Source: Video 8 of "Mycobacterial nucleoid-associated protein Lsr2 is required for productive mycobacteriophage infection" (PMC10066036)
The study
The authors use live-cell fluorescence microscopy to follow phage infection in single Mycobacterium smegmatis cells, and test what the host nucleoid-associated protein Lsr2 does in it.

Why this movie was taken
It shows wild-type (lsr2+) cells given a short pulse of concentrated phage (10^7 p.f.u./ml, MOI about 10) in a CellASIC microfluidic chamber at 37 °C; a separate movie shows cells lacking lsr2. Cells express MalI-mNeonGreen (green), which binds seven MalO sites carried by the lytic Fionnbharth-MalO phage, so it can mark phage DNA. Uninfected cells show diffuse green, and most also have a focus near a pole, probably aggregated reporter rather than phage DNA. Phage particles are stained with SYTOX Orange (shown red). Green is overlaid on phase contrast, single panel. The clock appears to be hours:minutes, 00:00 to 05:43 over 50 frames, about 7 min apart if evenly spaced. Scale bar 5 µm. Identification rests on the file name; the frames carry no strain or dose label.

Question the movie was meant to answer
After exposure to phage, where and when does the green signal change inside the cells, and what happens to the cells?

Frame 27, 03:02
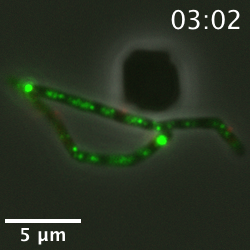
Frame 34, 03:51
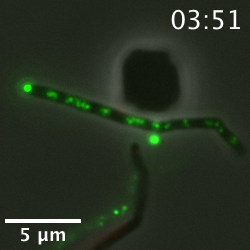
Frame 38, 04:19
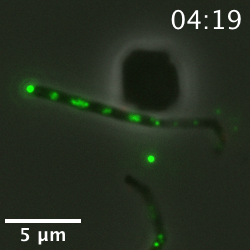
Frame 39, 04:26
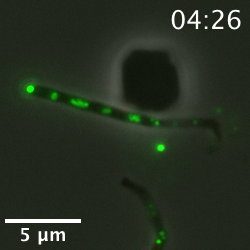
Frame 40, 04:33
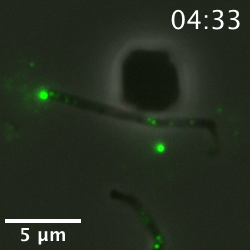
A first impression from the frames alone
Phage-DNA-like zones settle at near-regular spacing, with a similar interval in two separate cells. The notes stress that zones stay separate, but their spacing is also close to regular. By eye at 04:19-04:26 the four zone centres in the upper cell lie about 1.75-1.9 µm apart, and the outer ones about 1.5-1.6 µm from the pole aggregate and the junction. In the arc near 03:02 the small zone, the large zone and the signal near the aggregate are also about 1.8 µm apart, and the large zone sits near mid-cell. Independent random entry sites would not be expected to give matching intervals. Host nucleoid lobes, a periodic feature of the mycobacterial envelope (surface undulations are known in other work), or mutual exclusion between growing DNA bodies could set it. With four zones in one cell and about three in another, chance remains possible.

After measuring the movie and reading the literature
Evenly spaced phage DNA zones: no fixed interval
In one infected bacterial cell four patches of viral DNA end up almost evenly spaced, but the patches move over time and in other cells their spacing roughly follows cell length divided by patch number, so this looks like patches sharing the available room and not a fixed ruler in the host.

Tests first. Host DNA is unlabelled in this movie and cell-surface topography was not recorded, so neither proposed host cause can be tested directly. The test that could be run, whether the interval recurs, came out against a fixed interval.

The reader saw patches of reporter-bound phage DNA settle at near-equal distances, with the same interval in two cells. This holds late in one cell of two. In the upper cell at frame 39 four zones lie 1.74, 1.88 and 1.91 µm apart, confirmed by segmentation and a second axis. But at frames 27-32 the peak intervals run from 1.5 to 2.3 µm; evenness comes, goes and returns. In the curved cell the two intervals match 1.8 µm only around frames 29-30, the gap to the aggregate is 1.1 µm, and other foci break the series.

The zones are mobile. Small foci appear to converge into upper zones 1 and 3, zone 4 ends over a micrometre from the static particle beside it, and the small arc zone travels about 1.5 µm. A pattern printed on the envelope would be expected to hold them still. Attached particles match the upper zones in number and order, but no better than any spaced arrangement would (p = 0.31).

In Lsr2-Dendra2 cells (S10), none of 9-10 between-zone intervals falls in 1.70-1.95 µm; they range from 1.16 to 3.04 µm. The single-infection cell of S7 has gaps of 3.5 and 2.7 µm at frame 54. Across eight multi-zone cells, mean spacing is 0.95-0.99 of cell length divided by zone number (rho 0.88), above random placement with a minimum gap (p about 0.035), though part of that relation is arithmetic. Some results go the other way: one arm of a cell lacking lsr2 (S9) shows 1.85-1.92 µm, one S7 threshold gives a 1.88 µm gap, and passive packing gives the late evenness in only 1-5% of runs.

The paper names these zones, shows this field in Fig. 4d, and suggests that available space may define them. In the passages and figures I read, including Extended Data Fig. 5, spacing is not measured. Lambda in E. coli already shows separate phage DNA compartments kept apart by the nucleoid.

Committed view: zones that stay apart and share the available length, about 70%; host nucleoid as spacer, about 15%; chance or frame selection, about 10%; fixed ruler, about 3%. The late even spacing is seen in one cell; its cause is inferred. It is a modest new case of known compartment separation.

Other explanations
(a) Host nucleoid lobes as spacers: about 15%. For: lambda compartments are separated by the E. coli nucleoid (PMC7393140). Against: nothing here labels host DNA, so it is untested; zone motion over 1 µm does not exclude it, since nucleoids can move. (b) Chance or frame selection: about 10%. For: 5 intervals in 2 cells; evenness fluctuates (peak CV 0.02, 0.20, 0.04); the two mean intervals agree within 0.1 µm in 16-23% of packing simulations. Against: all five intervals within 0.2 µm occurs in <0.4% of simulations, though that takes the best frames. (c) Fixed periodic envelope or other host ruler: about 3%. For: a near-1.8 interval does appear in one S9 arm. Against: zones slide relative to a static particle; 0 of 9-10 S10 intervals and neither S7 interval at frame 54 are in 1.70-1.95 µm. Surface topography was not measured. (d) Positions set wholly by attached particles: about 2%; number and order fit, but the zone 4 offset grows to 1.16 µm.

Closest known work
Nearest: PMC10066036 (source; passages and figures opened): same field and same zones, suggests available space sets them; spacing not measured in what I read. PMC7393140 (opened, passages; lambda in E. coli): different viral DNAs form separate compartments held apart by the nucleoid; same kind of separation; different host and phage; no regular interval seen in the passages read. PMC10311714 (opened, passages; review): SPP1 and other replication compartments, competition for space with the nucleoid, coalescence in herpesviruses. PMC7858621 (opened, passages): Lsr2 forms one or two major complexes on the M. smegmatis chromosome; no phage. PMC6978421 (search hit only, not opened): AFM of mycobacterial pole growth. Left as new: only the numbers (zone spacing, drift, and spacing against length/number in 8 cells).

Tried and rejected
First axis missed the right half of the upper cell; numbers discarded. Peak-finding in S7 and S10 split single zones (S7 frames 36-50 gave 1.09-3.06 µm; S10 frame 46 gave n=12, mean 1.83 µm, CV 0.43). That mean equals 1.8 by coincidence of mixing sub-peaks with true gaps, so it was replaced by segmented zones (CV 0.29-0.31). S7 frame 48 is threshold-dependent: 3.5/2.8 at two thresholds, 2.92/1.55/1.88 at the third, i.e. one value near 1.8. Lsr2 foci as a host template: 2D nearest neighbours, median about 1.0 µm, mix neighbouring cells; uninformative. S9 arms: 0.99-1.92 µm, zones too few per arm (at most 2) to test regularity.

